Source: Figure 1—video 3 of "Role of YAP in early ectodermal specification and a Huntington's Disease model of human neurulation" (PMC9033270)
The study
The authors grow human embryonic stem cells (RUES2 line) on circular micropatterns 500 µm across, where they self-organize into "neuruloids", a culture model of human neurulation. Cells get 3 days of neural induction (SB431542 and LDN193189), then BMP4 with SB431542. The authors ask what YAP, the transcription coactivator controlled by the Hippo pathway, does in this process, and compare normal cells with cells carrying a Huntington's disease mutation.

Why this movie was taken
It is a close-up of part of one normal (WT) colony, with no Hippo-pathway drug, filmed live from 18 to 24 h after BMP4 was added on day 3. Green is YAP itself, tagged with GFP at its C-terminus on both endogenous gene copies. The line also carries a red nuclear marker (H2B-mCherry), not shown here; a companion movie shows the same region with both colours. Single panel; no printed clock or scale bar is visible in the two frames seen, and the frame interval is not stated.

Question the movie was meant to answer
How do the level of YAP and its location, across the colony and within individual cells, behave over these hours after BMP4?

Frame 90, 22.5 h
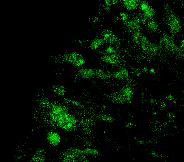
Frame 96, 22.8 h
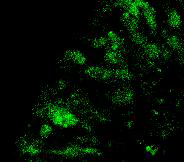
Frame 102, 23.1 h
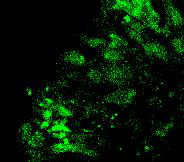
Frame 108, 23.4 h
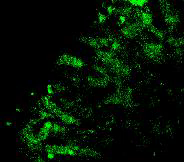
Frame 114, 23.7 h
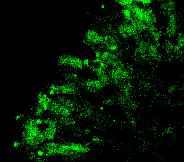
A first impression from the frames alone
The strongest YAP cell's patch is replaced within one image step by many intense YAP-rich, chromatin-poor bodies. Seen: a large coherent patch at 22.8 h is replaced at 23.1 h by many small intense pieces. Most are gone by 23.4 h, the patch does not return in its old form, and specks lie over the empty ground. The notes found mostly weak or average H2B under the pieces and a local YAP gain of about three quarters, too much for simple fragmentation of one cell. Inference: blebbing or extrusion of one or more YAP-high cells, or loose debris drifting in. The cell that had been most YAP-rich is the one lost, so very high YAP might mark cells about to be expelled, but this is one event.

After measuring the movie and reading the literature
Bright YAP patch replaced by pieces at edge
At the rim of one normal stem-cell colony a YAP-bright patch gives way, between two images half an hour apart, to several smaller bright bodies; the cause cannot be settled from this film, and counts from four films give no sign that high YAP marks cells for loss.

The cause of this event cannot be tested here: there is no death or membrane marker, no depth information, and only one image per half hour. The idea that high YAP predicts loss could be tested in part, and came out without support.

What is seen is one event in one normal colony. A YAP-bright border patch is replaced by several compact bright bodies: three blobs in the region become six, then ten and thirteen, sharpness jumps there and hardly elsewhere, and H2B does not drift. Green specks lie outside the colony afterwards.

Several details of the first reading fail. All 21 images match the clocked wider movie, so each step is 30 minutes and the clip runs 14-24 h, not 18-24 h; the change had from 22:00 to 22:30. GFP also rose x1.43 outside the region in that step, leaving a local excess of x1.15, which 2 of the other 19 steps equal or beat. H2B under the pieces is above chance, and only one of six bodies is clearly chromatin-poor, though overlap in depth could mislead either way. The patch was third brightest in the quadrant, and bright YAP stays at the site. Nor is the event statistically rare: 44 of 285 late steps at bright peaks gain as many sharp bodies.

Death or blebbing of one or two border cells is the leading account, at a little under even odds. A round H2B-rich body sits beside the patch beforehand, and condensed H2B bodies are common. Cells rearranging or entering the projection come close behind. Debris or a local depth change is less likely.

Does extreme YAP mark cells for loss? Forward in time, the brightest WT peaks drop more often than dimmer ones (42 of 489 against 99 of 1895), and HD movies lean the same way (10 of 193 and 5 of 24). Played backwards, the brightest peaks drop as often or more (52 of 477, 15 of 188, 6 of 20), so this has no direction in time. TRULI shows none in 24. These are repeated looks at few cells, and the test cannot see fragmentation.

The paper reports rising border YAP and sporadic nuclear enrichment, and no description of the event was found. Extrusion of cells forced to make active YAP is known in MDCK mosaics; in human pluripotent mosaics cytoplasmic YAP goes with losing. What remains is a single undescribed, unexplained event and a timing correction.

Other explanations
(a) Live rearrangement, or other YAP-bright border cells moving into the projection, about 35%. For: 30-min gap, elongated and ring-shaped bright cells at 23:00-24:00, H2B under the pieces, commonness of such count changes. Against: number, sharpness and brief life of the pieces.
(b) Debris drifting in, about 8%. For: loose specks, free debris in HD. Against: pieces lie in tissue at the patch site.
(c) Imaging or display artefact, about 7%. Whole-image GFP jumps are routine (x0.79-1.37 WT, up to x1.75 HD). Gradient ratio 1.33 at frame 102 is between 1.51 (frame 96) and 1.45 (frame 114), so no special striping. Drift and splicing excluded; local change of depth is not.
(d) Very high YAP marks cells for loss, about 5%. For: forward in time, top-level peaks fall below 0.6 more often: WT 42 of 489 (dimmer 99 of 1895), HD quadrant 10 of 193 (69 of 2579), HD detail 5 of 24 (11 of 591). Against: the same test on the reversed movie gives as much or more: 52 of 477, 15 of 188, 6 of 20, so the excess has no time direction, as regression to the mean predicts. TRULI: 0 of 24 forward, 0 of 21 reversed. Peak-steps are repeated looks at the same cells, and the test is blind to fragmentation. Of two brighter WT peaks at 22:00, one persists to 23:30; the other dims to 0.72 and later 0.67 per step.

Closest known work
Nearest, opened in passages: PMC4914932. MDCK cells induced to express active YAP(5SA), but not WT YAP, are extruded among normal cells (10% to 50%). Same: high YAP and expulsion. Differs: forced mutant YAP, mosaic, fixed counts, canine line. Left as new: one uncaused, unexplained event with endogenous YAP in a human neuruloid.
PMC8443275 (passages): in mosaic human pluripotent cultures, crowded cells with cytoplasmic YAP undergo apoptosis and extrusion, and YAP overexpression rescues them; opposite direction.
PMC6414319 (passages): dynamic and apoptotic blebbing of freshly plated hESC; ordinary source of such bodies, no YAP.
PMC7078805 (abstract; a search of its text for bleb, fragment and endogenous YAP found nothing): PGE2/EP2 in the MDCK system.
PMC5504293 (abstract only): YAP activation promotes elimination of damaged mouse hepatocytes.
PMC9033270 (source): same movie, event not described in the parts read.

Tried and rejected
Scale-normalised cluster detector: missed the known event, discarded. Absolute-threshold detector: finds it but does not rank it apart. Body-count rise around each bright peak: the event (+2) is matched by 44 of 285 late steps. Peak persistence: scores the patch as surviving (0.85), so it tests loss of local signal and not fragmentation. The forward excess of loss in bright peaks was rejected after time reversal. The raw GFP gain was rejected after field correction. Drift, splicing and whole-field refocus were tested and rejected.

